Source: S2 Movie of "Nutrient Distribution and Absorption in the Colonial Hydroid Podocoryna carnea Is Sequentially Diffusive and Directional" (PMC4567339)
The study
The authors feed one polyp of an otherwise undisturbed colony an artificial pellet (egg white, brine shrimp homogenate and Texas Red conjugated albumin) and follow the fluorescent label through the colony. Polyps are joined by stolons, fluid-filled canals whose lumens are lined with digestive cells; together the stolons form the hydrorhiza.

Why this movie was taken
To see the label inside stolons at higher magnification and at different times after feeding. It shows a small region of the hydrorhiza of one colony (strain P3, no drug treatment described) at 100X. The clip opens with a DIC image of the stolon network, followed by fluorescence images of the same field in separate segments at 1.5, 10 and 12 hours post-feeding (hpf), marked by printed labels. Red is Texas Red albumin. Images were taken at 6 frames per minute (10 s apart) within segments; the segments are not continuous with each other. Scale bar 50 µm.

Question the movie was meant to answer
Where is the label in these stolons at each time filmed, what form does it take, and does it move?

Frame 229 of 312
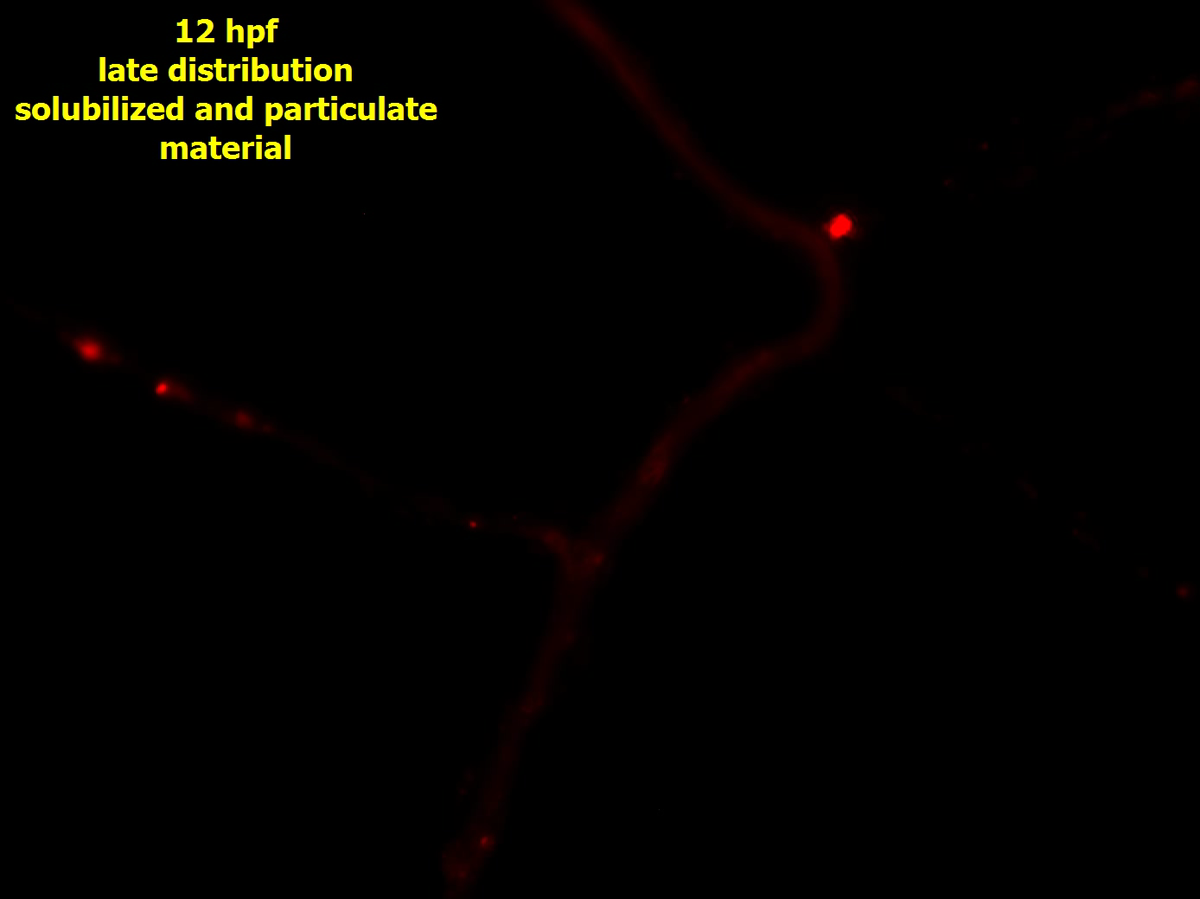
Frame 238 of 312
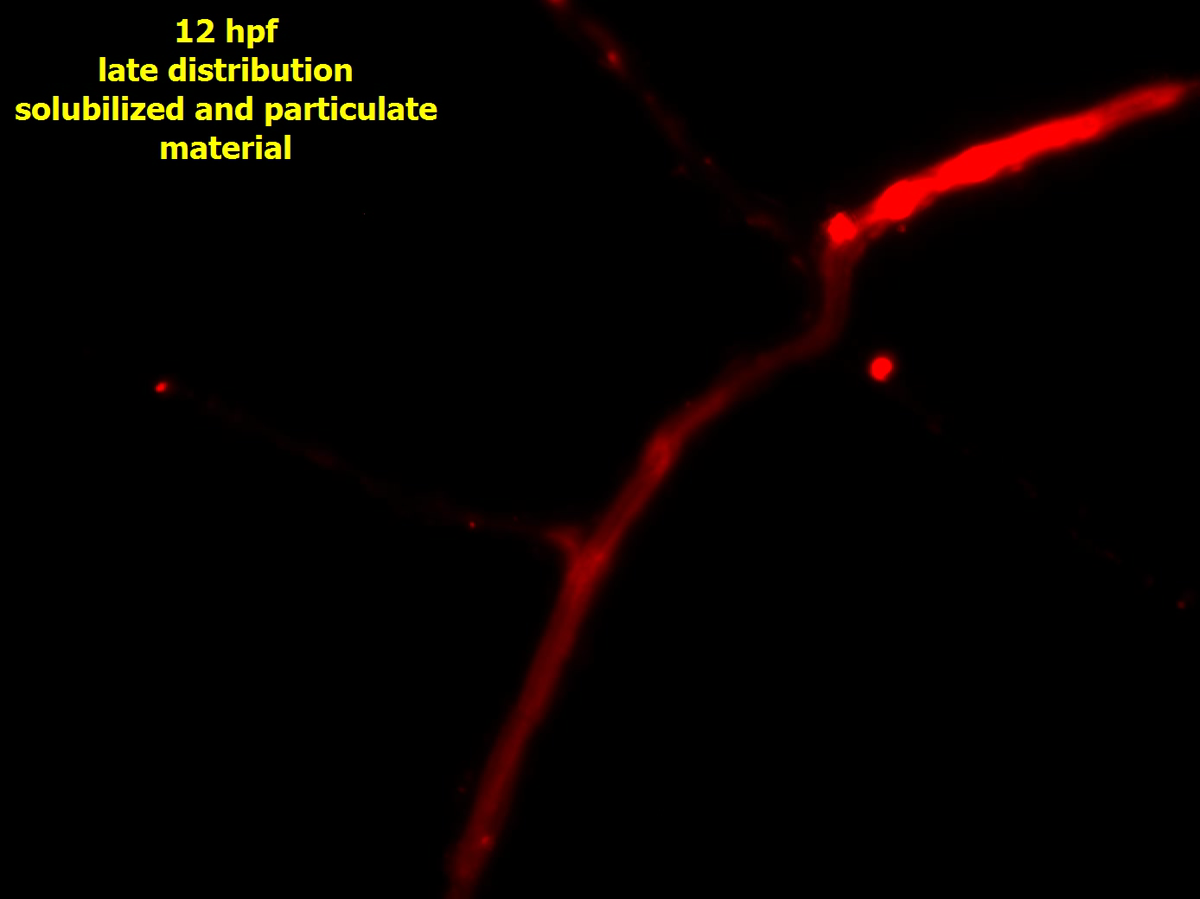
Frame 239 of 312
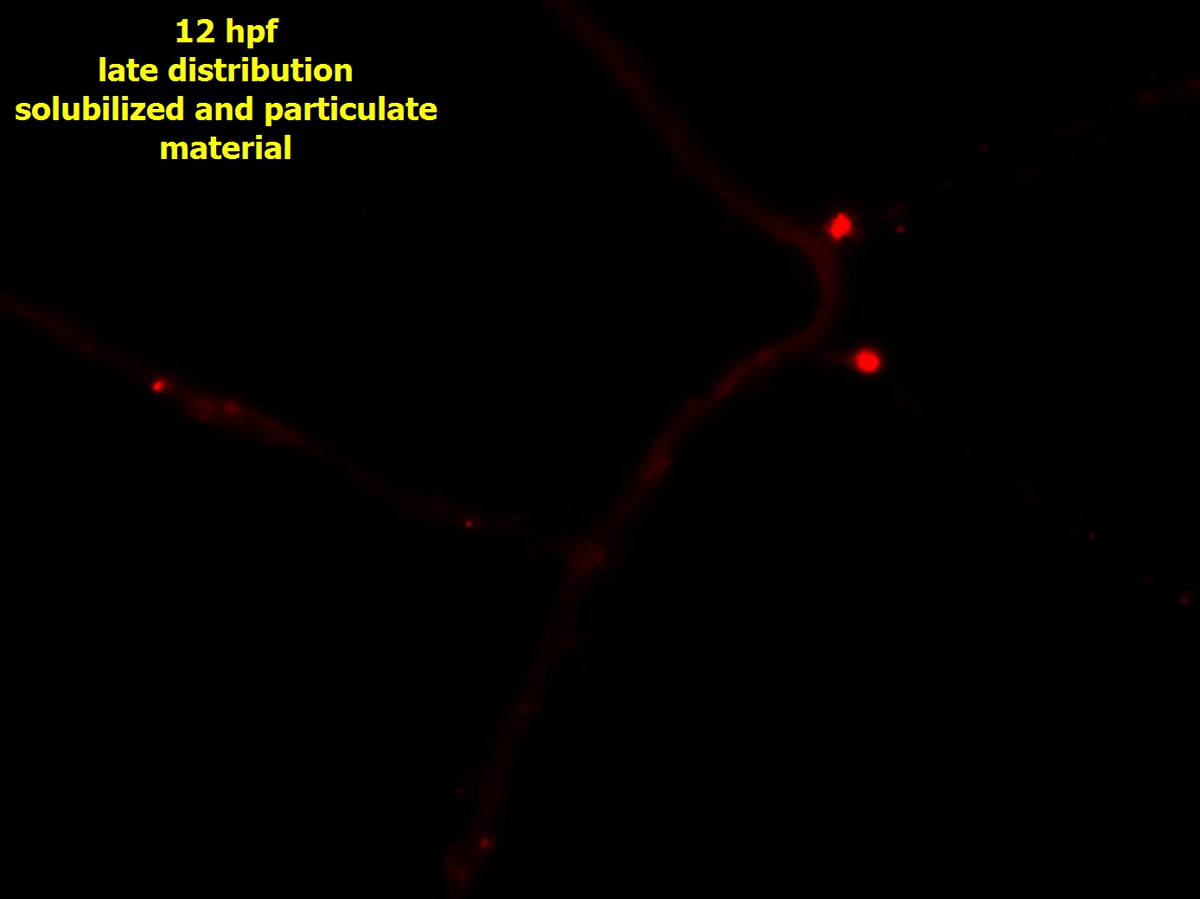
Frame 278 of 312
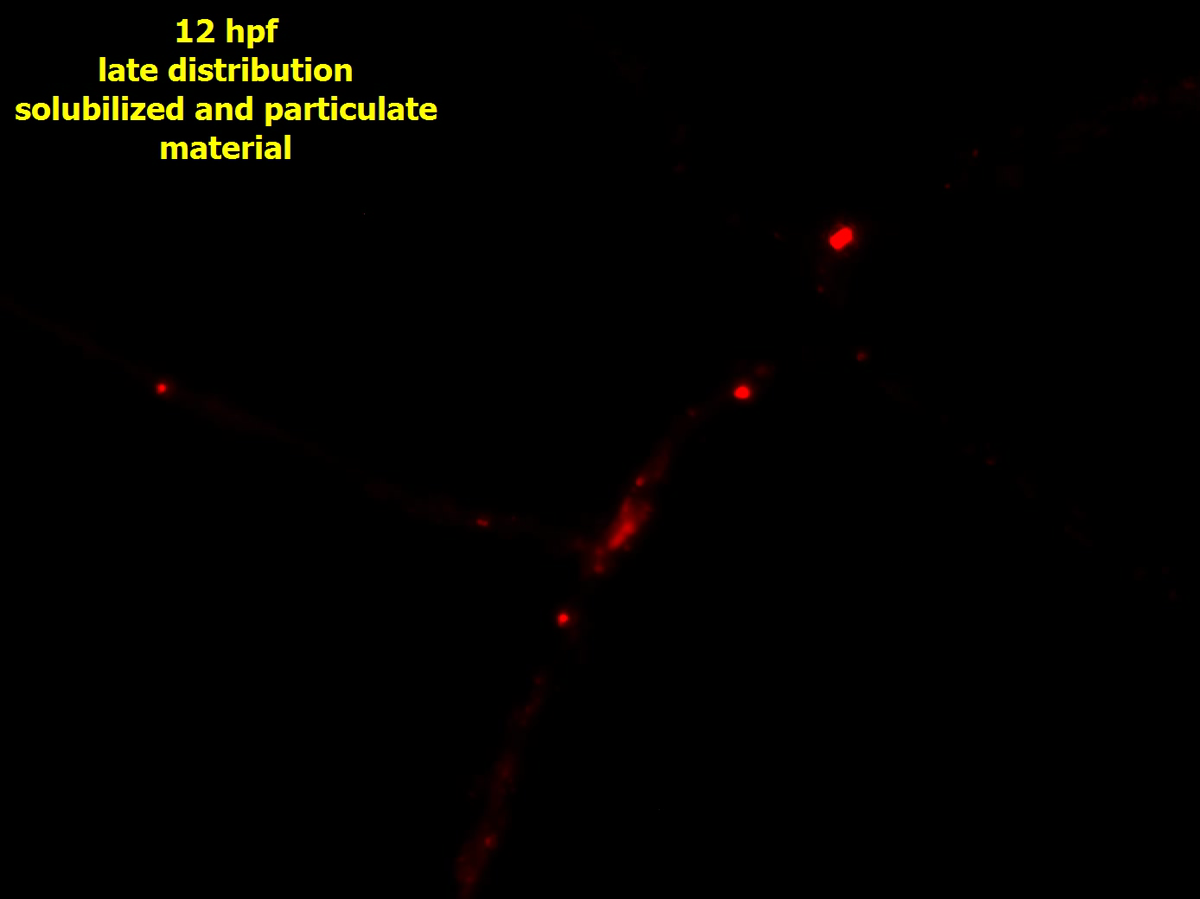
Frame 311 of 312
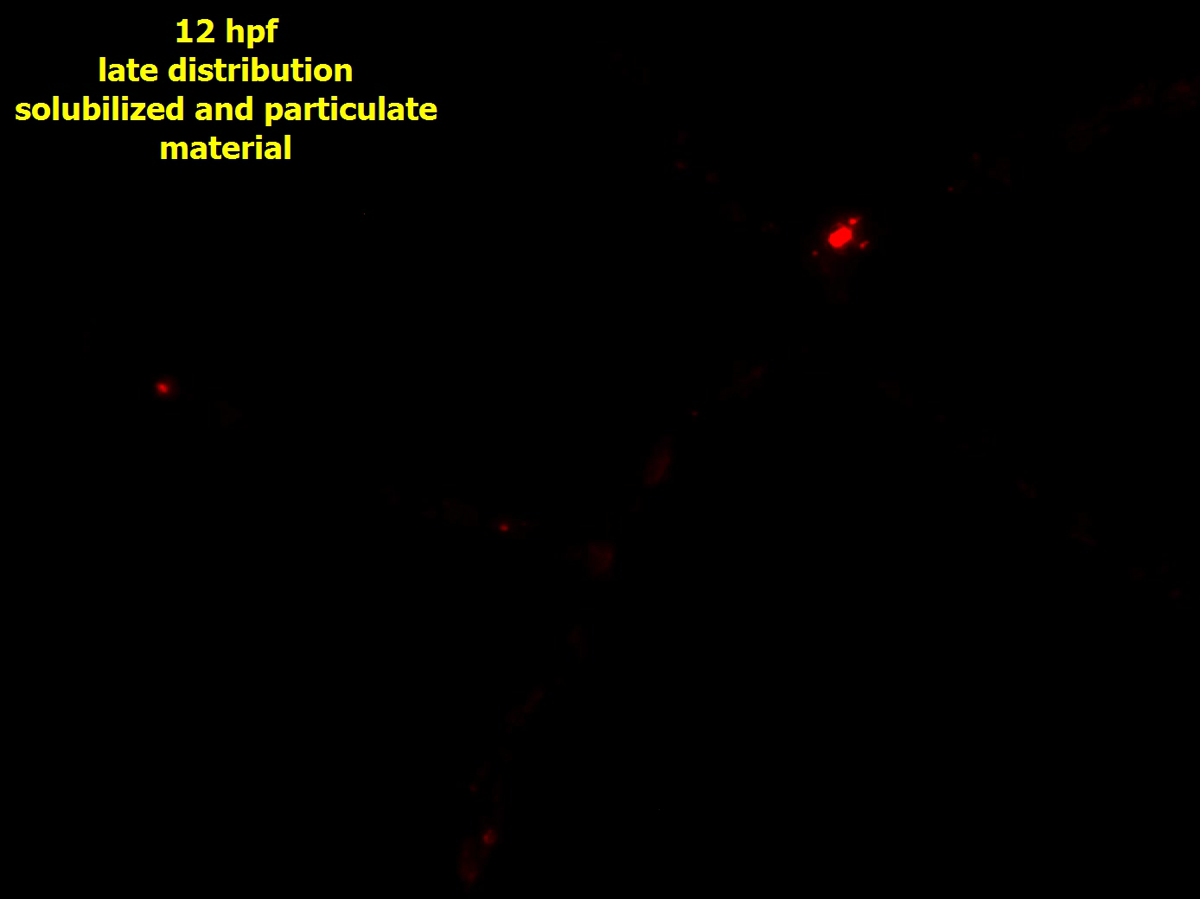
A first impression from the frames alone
Smooth label is routed through some branches and stops at the mouth of an open branch. At 12 hours the glow repeatedly makes one continuous path from the upper left through the connecting to the lower stolon (frame 229) but does not fill the lower right stolon. That stolon carried a slug at frame 101 and still admits particles at frames 266 and 293, so it is not permanently sealed. Inference: high resistance, a closed far end or balanced pressure at both ends could keep flow out. This would let a colony direct nutrients without a valve at the junction.

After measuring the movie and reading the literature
Dissolved food skips one side branch for minutes
At one canal crossing in one hydroid colony, dissolved labelled food never filled one side branch during about 20 minutes filmed 12 hours after feeding, although the neighbouring canals filled repeatedly and the same branch had taken the label at 10 hours in two clear frames.

The cause could not be tested: the movie has no timed lumen width for the avoided branch at 12 hours, no polyps in view and only one crossing in one colony. What follows is about where dissolved label was seen.

A hydroid colony shares food through fluid-filled stolons. Here two upper stolons meet a connecting stolon, leading to a lower and a left one, and a lower right stolon. The first reader said that at 12 hours after feeding the smooth label takes the connecting and lower stolons and stops at the mouth of the lower right one.

The pixels agree. The lower right stolon filled in 0 of 122 frames and the connecting one in 22, in 12 episodes; the zero holds at six detector settings. The display is clipped at black, but lower right points that were never black do not brighten when the connecting stolon does. A share of 20% or less at the black points would be missed.

Several results narrow the claim. When an upper stolon was filled (28 frames), the connecting stolon filled in 16, and in 12 neither branch did. The left stolon filled in only 3 of 122 frames. The lower right stolon is not sealed: particles travel up to 91 um into it, and short bright runs reach 32 um.

At 10 hours the choice looks reversed: the lower right stolon filled in frames 136 and 152 and the connecting one in none of 62. This is thin. In frame 136 the connecting stolon brightened in part. Frame 153 shows the same route by eye but is too dim for a fair comparison, frame 173 is spoiled by glare, and loose settings score moving particles as connecting-stolon fills. Fisher gives p=0.011 on episodes that are not independent. I put the change of route at 35%. At 1.2 hours both fill.

The branch conducted at 10 hours, so I infer changeable resistance or balancing pressure at its far end; muscle narrowing is one option, polyp beat phase another. That the colony directs nutrients in this way is untested.

The paper prints this pattern (Fig 6B) to show solute, plots an output stolon without visible pulses in another colony (Fig 5), reports unequal delivery over hours and proposes control by stolon radius. The same group earlier mentioned closed branches beside flowing parents as anecdote. What is left as new is the count at one crossing and the tentative change of route. Fast DIC with fluorescence over hours, with the end polyps in view, would settle it.

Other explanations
1) Far-end pressure or polyp beat phase, within the main explanation: about 40%. For: LR receives material from CON when UL/UR are dim (frames 291-294). Against: needs stable phase over 12 CON episodes; but published lumen periods of 180-491 s mean only a few cycles were filmed.
2) Clipped display hides a faint LR glow: about 10% as whole cause. Never-clipped points show no rise; glow at or below 20% of CON's would be missed at black points.
3) 10 s sampling misses LR fills: about 10%. None of 22 CON-fill frames shows LR filled.
4) Focus or depth: about 3%. LR particles are sharp at 12 h and LR glow is seen at 10 h.
5) For the 10 to 12 h change only: chance from two short clips with two informative LR frames: about 40%.
6) Uptake at the LR mouth: about 3%; other branches carry label along their length.

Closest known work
Nearest: PMC3743812 (opened), same group and species: anecdotal closed stolon branches joined to parent stolons with flowing fluid, and axial muscle continuous at branch points. Left as new: counts at one identified crossing, and tentative evidence that the avoided branch changes. PMC4567339 (source, opened): Fig 6B pictures it, Fig 5 plots an output without visible pulses. PMC4659590 (passages opened): blebbistatin stops lumen oscillation; no routing. PMC4582120 (passages opened): valve-like structures at polyp-stolon junctions, not stolon crossings. PMC11658467 (abstract only). Dudgeon 1999, Blackstone 1996, Van Winkle and Blackstone 1997: not opened.

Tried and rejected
Display clipping as the full cause. Repeated frames: only the DIC title is duplicated. Glow width as lumen proxy: 7-12 um in every filled branch, uninformative for an unfilled LR. Frame 173 dropped for glare; frame 153 dropped as evidence because CON sensitivity is poor at that brightness. Permanent block of LR and a single fixed 12 h route: both rejected.

